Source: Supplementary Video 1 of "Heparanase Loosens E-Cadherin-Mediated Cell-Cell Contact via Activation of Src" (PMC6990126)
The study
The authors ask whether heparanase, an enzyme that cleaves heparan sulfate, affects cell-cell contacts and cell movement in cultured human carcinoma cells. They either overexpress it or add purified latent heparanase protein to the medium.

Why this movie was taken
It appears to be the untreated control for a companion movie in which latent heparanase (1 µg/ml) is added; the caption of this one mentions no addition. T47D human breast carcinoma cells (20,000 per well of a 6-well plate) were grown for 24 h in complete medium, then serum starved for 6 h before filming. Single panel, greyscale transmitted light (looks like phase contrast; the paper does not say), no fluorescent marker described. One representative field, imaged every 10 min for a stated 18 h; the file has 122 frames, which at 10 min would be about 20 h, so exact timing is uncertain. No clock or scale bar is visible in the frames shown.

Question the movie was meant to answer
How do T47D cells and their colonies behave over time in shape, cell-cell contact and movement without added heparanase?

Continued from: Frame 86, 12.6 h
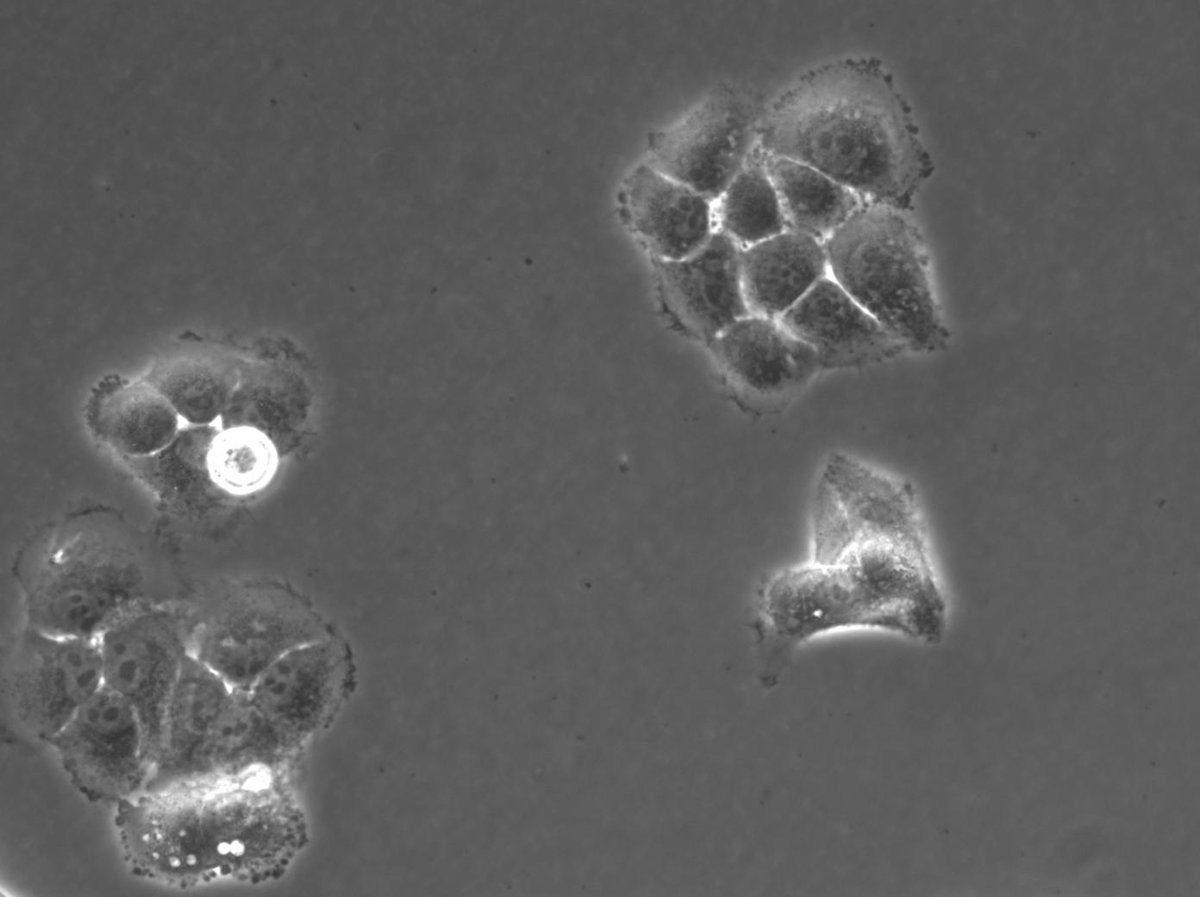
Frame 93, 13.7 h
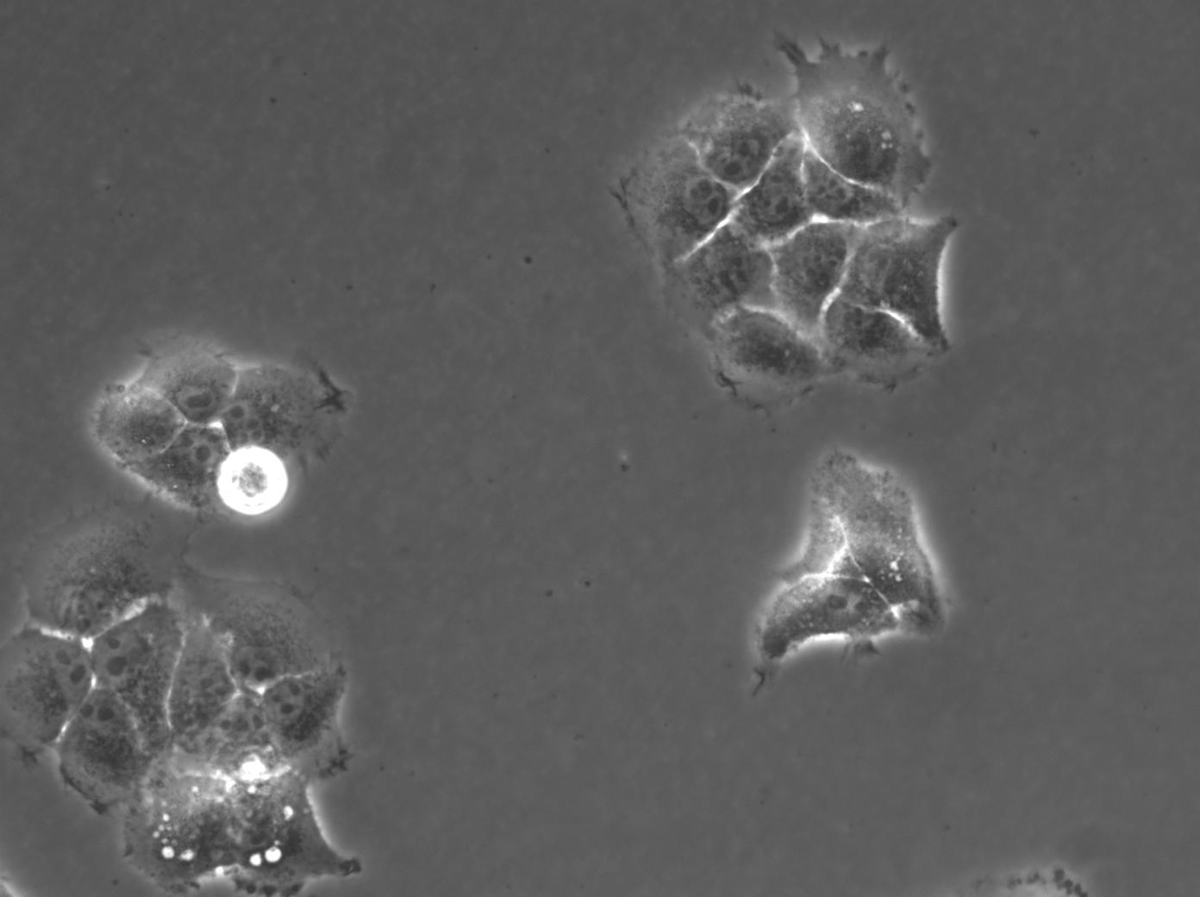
No cell rounds up or divides in this interval; the islands shift from making daughters to settling them into the sheet. In the upper island all ten cells remain, and the beaded gaps around its newest daughters become mostly thin, continuous seams, which fits junctions maturing as the cells flatten. Its outline stays active: the top cell pushes out a spiky margin, mainly after 13.5 h, while the right cell's free edge bows inward between two corners, probably contractile tension between anchored points.

In the lower-left island, the two droplet-bearing cells flatten against the sheet, so the bright band along their border narrows to a small, round refractile body, probably what is left of the dead cell. The right one of the pair extends a tail outward from 13.4 h, so it is alive and its droplets are vesicles or engulfed material.

The trio's last refractile daughter flattens, leaving thin seams. The smallest island's clefts narrow, while its persistent sphere sits at the island's edge, still unspread. The two left islands approach again around 13.4 h, but by 13.7 h only a fine strand is visible between them, so they remain separate.

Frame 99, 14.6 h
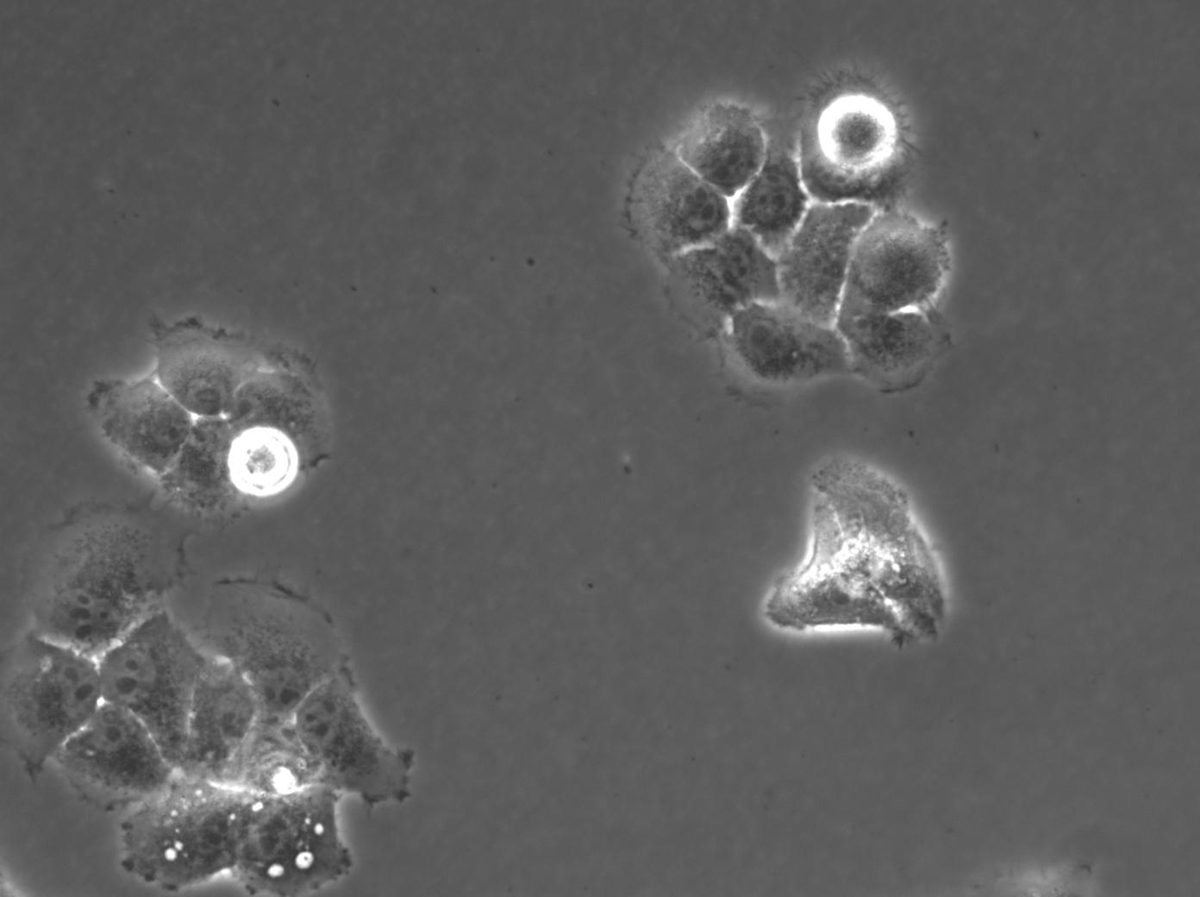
The upper island's top cell lets go of the dish and rounds, probably entering mitosis. It keeps its spiky margin through 14.3 h, becomes a smooth dome at 14.4 h and is a sphere at 14.6 h, ringed by fine radial spikes that are probably retraction fibres still anchoring it. It has not divided. The small neighbour beneath appears to spread around its base, again keeping the sheet closed. The right cell's inward-bowed edge straightens and then bulges as the cell thickens, so its edge tension has eased; mitotic preparation is only a guess.

In the lower-left island, the right cell extends outward from 14.1 h while staying joined. The two droplet-bearing cells withdraw their tails and stay side by side. Above them, the small refractile body lies over or inside a cell whose cytoplasm now shows a swirled, concentric texture, so this neighbour may be carrying the dead cell's remains.

The trio's tail cycles again, while its seams dissolve into bright granular material, suggesting overlap or thickening. The two left islands approach around 14.0 h without a lasting union.

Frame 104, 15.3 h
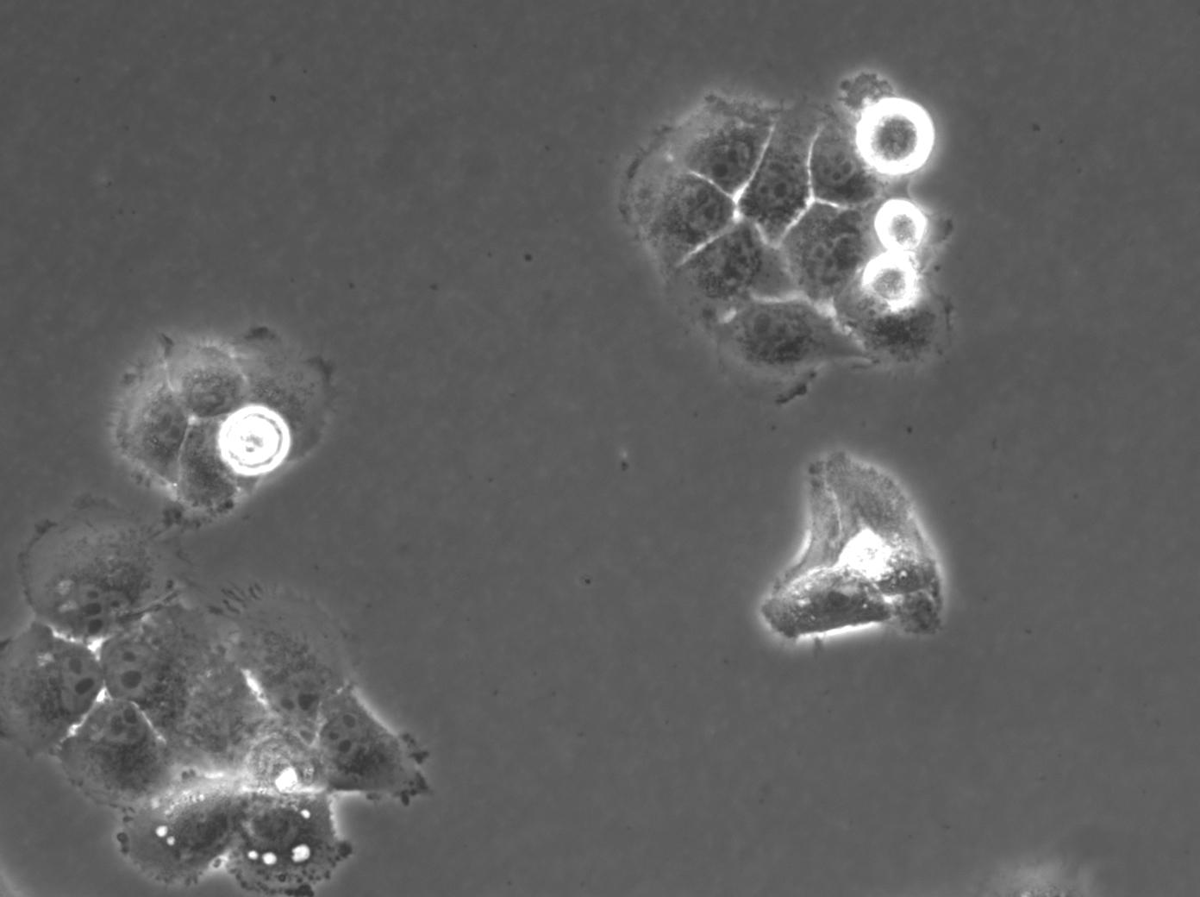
The upper island's right cell confirms the mitotic guess from its thickening at 14.6 h. It rounds into a sphere by 14.7 h, holds through 15.0 h, becomes two blebbing bodies by 15.2 h and two smooth, touching spheres by 15.3 h, taking the island to eleven cells. The daughters are still refractile, so their cortex has calmed before their adhesions spread them again. The top cell, spherical since 14.6 h, has outlasted this whole sequence undivided; a longer metaphase is likely. By 15.3 h it shifts outward, exposing the flat neighbour beneath, so its footing is weak though it stays attached.

The trio's granular material gathers into a compact bright mound about where the slower daughter had flattened, while seams reappear around its lower-left cell. That daughter may be contracting, piling up on its neighbours or dying; identity is uncertain. The lower-left cell's tail cycles twice more. In the lower-left island, the two droplet-bearing cells thicken and pull in, opening a clear cleft between them at their free edge. The smallest island's lower tip again nearly reaches its neighbour, without a clear junction.

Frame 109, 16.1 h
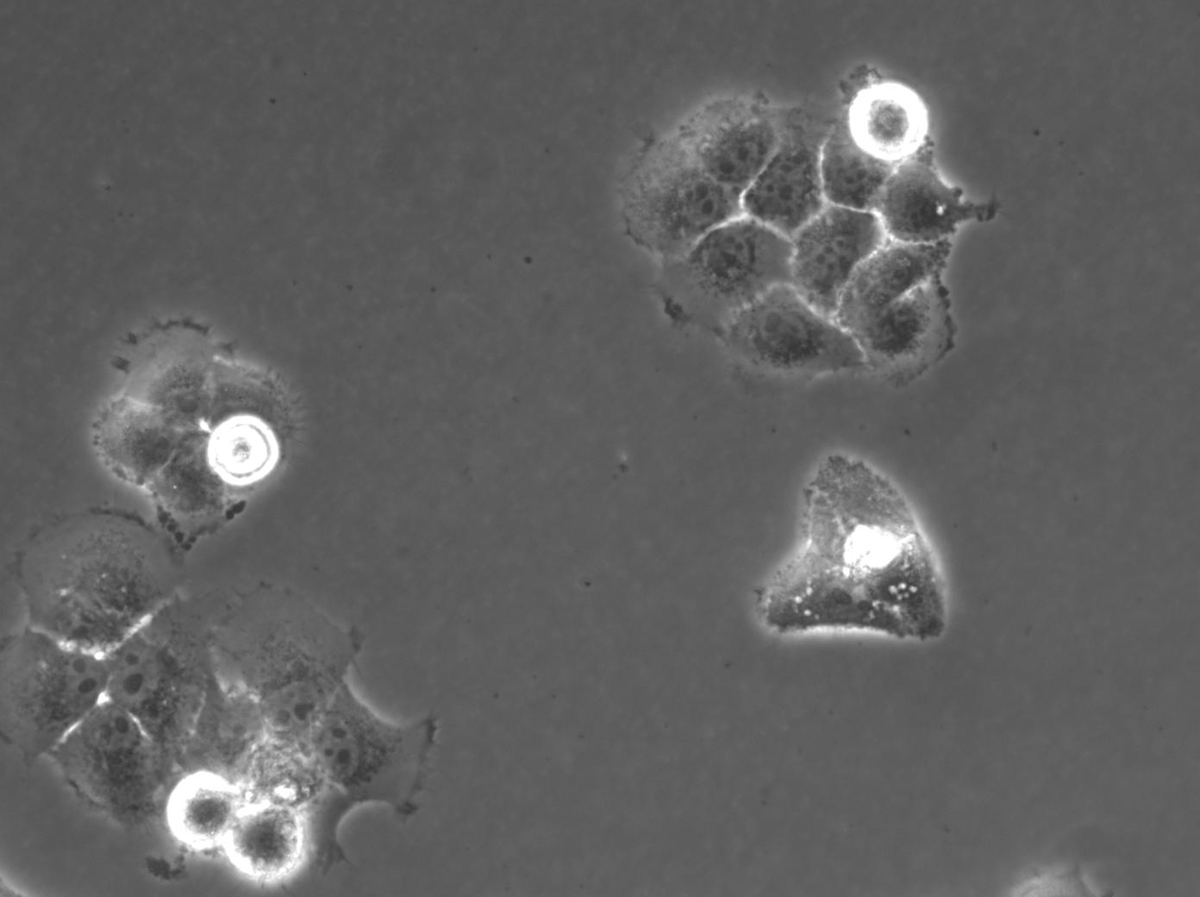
The upper island's newest daughters regain adhesion quickly. They lose most of their refractility by 15.5 h, flatten into polygons by 15.8 h and share bright seams with their neighbours, so the sheet absorbs them in under an hour. From 15.6 h their free edge pushes out dark, knobbly ruffles, and the upper daughter's become a narrow protrusion by 16.1 h, probably respreading. The top cell has now stayed spherical for about 1.5 h, longer than most confirmed mitoses here, so a delayed metaphase or failing mitosis is likely.

In the lower-left island, the two droplet-bearing cells round in turn: the left from 15.6 h and the right after it, both spherical by 16.1 h. They are probably the sisters born near 1.0 h and may be entering mitosis nearly together, but neither has divided. As they withdraw, the right cell's edges bow inward between anchored corners, suggesting tension.

The trio keeps its compact bright mound, and its lower cells hold bright vesicle-like granules, possibly a sign of stress. The smallest island's lower tip again reaches its neighbour, and its sphere remains unspread.

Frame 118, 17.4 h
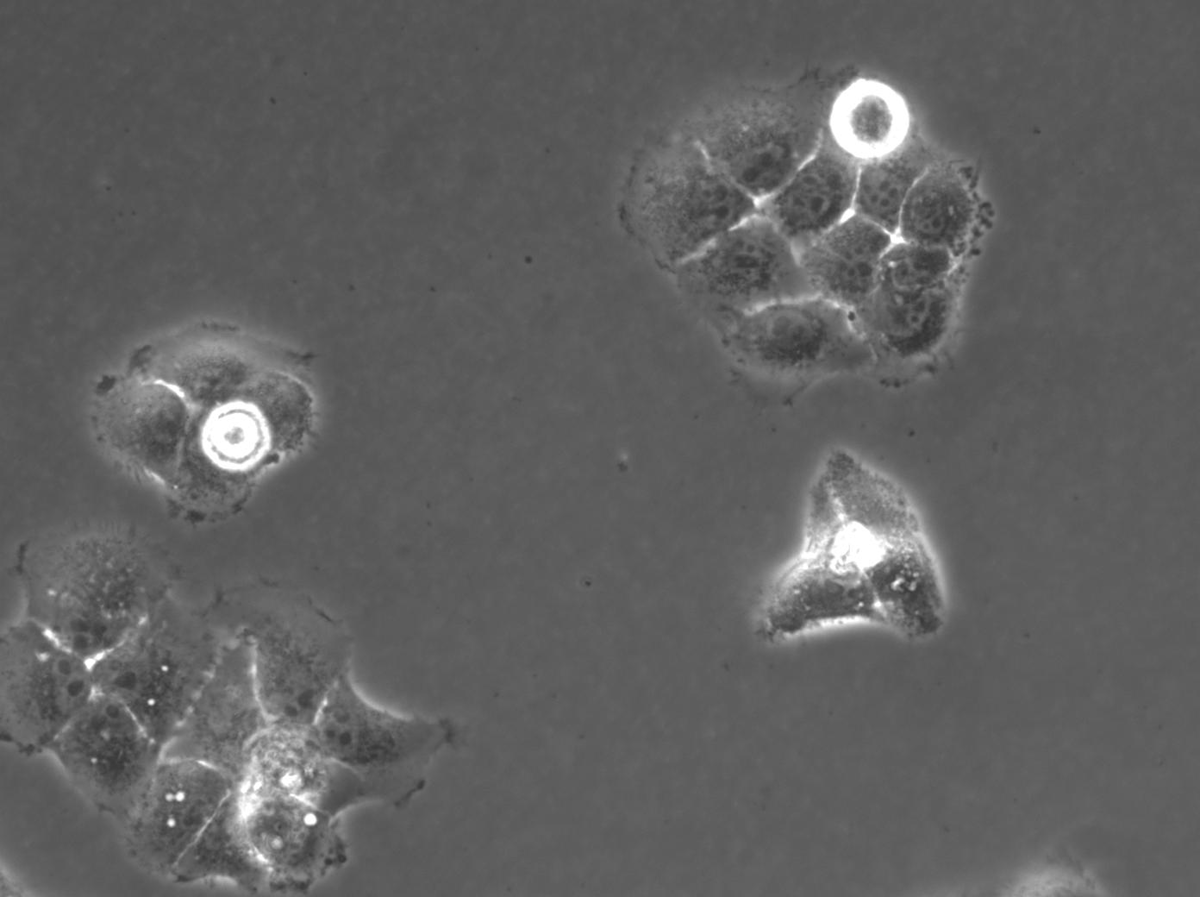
Both rounded cells of the lower-left island divide. The left sphere becomes blebbing bodies by 16.4 h, then two flattening daughters joined along a seam by 16.5 h. The right sphere follows about half an hour later: it holds through 16.7 h, blebs violently at 16.8 h, and by 17.0 h is one flattened daughter bearing a large droplet beside a smaller sphere, which flattens by 17.4 h under crowded, granular cytoplasm. So their droplets did not stop them cycling. One left daughter carries most of the visible bright droplets, suggesting vesicles inherited unequally rather than debris on top.

The upper island's top cell stays spherical after nearly three hours, which strengthens the case for mitotic arrest. Its neighbours still form a continuous sheet beneath, and the right cell's narrow protrusion broadens into a ruffled edge.

In the trio, seams sharpen around the persistent mound and granules become fewer in the lower-left cell, so sustained stress looks less likely there. The smallest island withdraws its tip, leaving the two left islands separate, while its sphere shifts inward without spreading.

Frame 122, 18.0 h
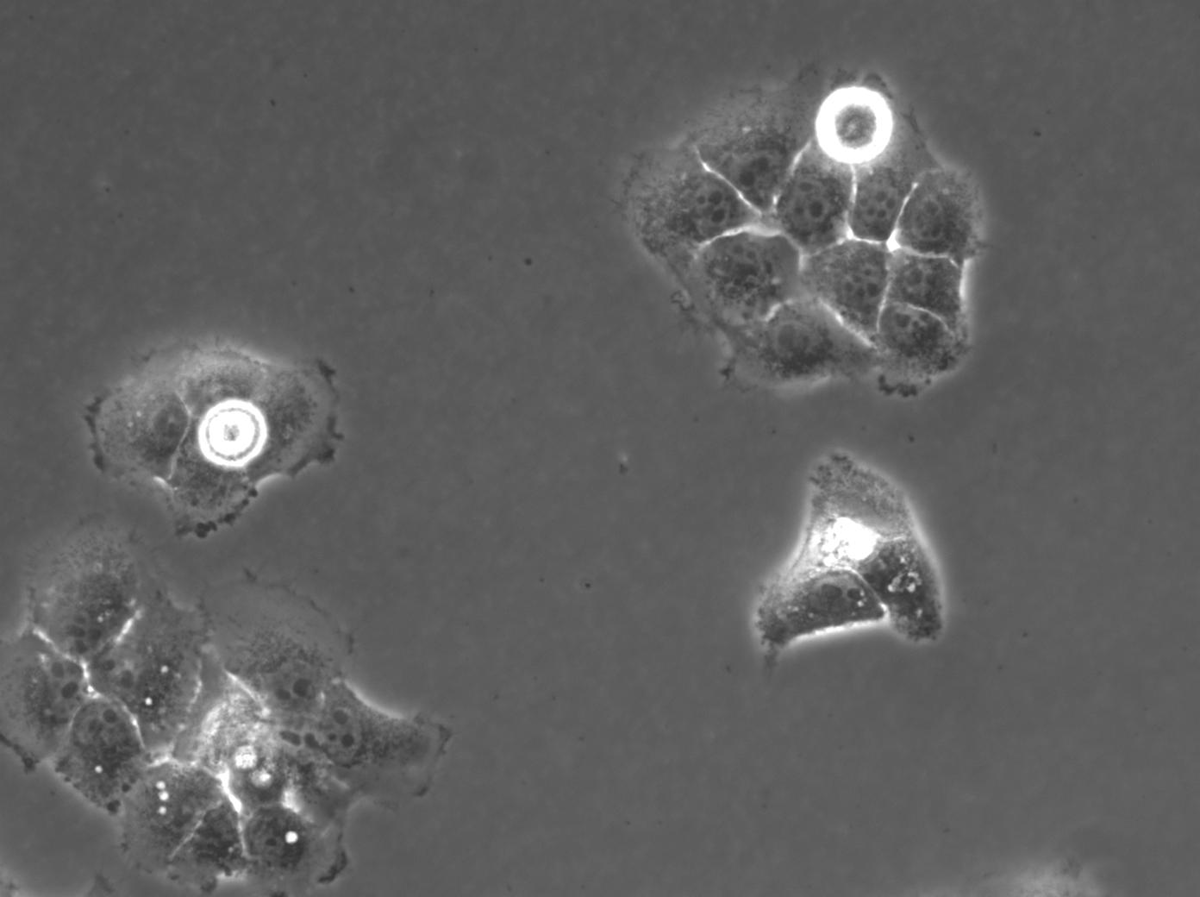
The lower-left island resolves its post-division crowding, probably by spreading and sliding cells past one another. Bright seams sharpen around the small cells along its lower edge by 17.9 h, and at 18.0 h the droplet-bearing right daughter and a second dark body beneath the refractile remains lie side by side, as expected for the two sisters. The granular, thick cytoplasm shifts inward over the central cell, suggesting overlap. The upper-right cell broadens its thin margin from 17.6 h as its bright border with the central cell is lost or repositioned, so neighbours exchange contacts without leaving.

The upper island's right-hand cells withdraw their knobbly ruffles. By 18.0 h their free edge is smooth and the borders between them are distinct, consistent with settling into the sheet. Its top sphere shifts inward over spread neighbours, still undivided after about 3.4 h, further favouring arrest.

In the smallest island, the right margin spreads while the lower tip retracts at 17.9 h, leaving fine radial fibres, then re-extends by 18.0 h. Such reversible protrusion still produces no junction with the neighbouring island.

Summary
T47D islands balance neighbour cohesion against a changeable grip on the dish. Throughout, free margins protrude, retract and leave fibres, while cells inside exchange and reseal contacts. The trio's lower-left cell repeatedly extends and shortens its tail without leaving, probably through cycles of adhesion and contraction.

Division is the main driver of change. Cells round, bleb during cytokinesis, and usually respread against their neighbours within an hour. About fifteen divisions can be followed: in the lower-left island at 1.0, 6.1–6.4 (two), 8.9, 9.8, 16.4 and 16.8 h, in the smallest island at 2.5 and 5.2 h, in the upper island at 8.9, 9.4, 11.3, 12.0 and 15.2 h, and in the trio at 10.4–10.6 h. The upper island grows from six to eleven cells; the smallest grows from three to five and ends as a sphere over about four flat cells. Beaded gaps between daughters mature into thin seams, consistent with rebuilding cadherin junctions, which are not labelled here. At 18.0 h all four islands remain. Hours are read from the frame number; at 10 min per frame every interval would be about a tenth longer.

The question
Without added heparanase, T47D cells stay in cohesive islands that grow by division, remodel their edges and move little as a whole. No cell is seen migrating away. Islands remain compact or irregularly polygonal, with extensive but dynamic contacts: compare 0.0, 10.0, 13.7 and 18.0 h. The two left islands seem to touch at 10.0 h but separate again. The lower-left island spreads and becomes more irregular by 18.0 h.

The movie answers the descriptive question clearly for this field, but the heparanase question only partly: it is one unmeasured field, junctions are unlabelled and the cells' own heparanase is unknown. In the companion movie with latent heparanase, spiky cells do pull away from a large, loose group. That group was already irregular in its first frame and a separate island at its edge stays compact, so this pair of fields alone cannot assign the difference to the protein.

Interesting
First, some rounded cells outlast normal mitosis. The smallest island's cell stays refractile from about 3.3 h, and the upper island's top cell from 14.6 h. Mitotic arrest is likely for the second; poor attachment or death fits the first equally well. Histone-H2B imaging, phospho-histone H3 and a caspase reporter would separate these.

Second, the old refractile cell turns lumpy at 6.1 h and collapses near 11 h, leaving a small refractile body on or in the sheet. Bright vesicles appear in a flat cell beneath it from 7.4 h, before the collapse, and larger droplets later fill both bottom cells, which go on to divide. Epithelial cells can engulf dying neighbours in other systems [PMC5712531, PMC3022573], so uptake of its fragments is plausible; the cells' own vesicles would look alike. Respreading is less likely, because the same two flat cells are there before and after. Differently labelled mixed cells and lysosome dye would test this.

Third, daughters form seams with neighbours quickly, yet facing islands touch without joining. Freshly divided cells may inherit or rebuild junctions more easily than ruffling margins create them, or the margins may simply retract too soon. My confidence is low, given few encounters. E-cadherin-GFP imaging of both contact types, with and without latent heparanase, would test it.

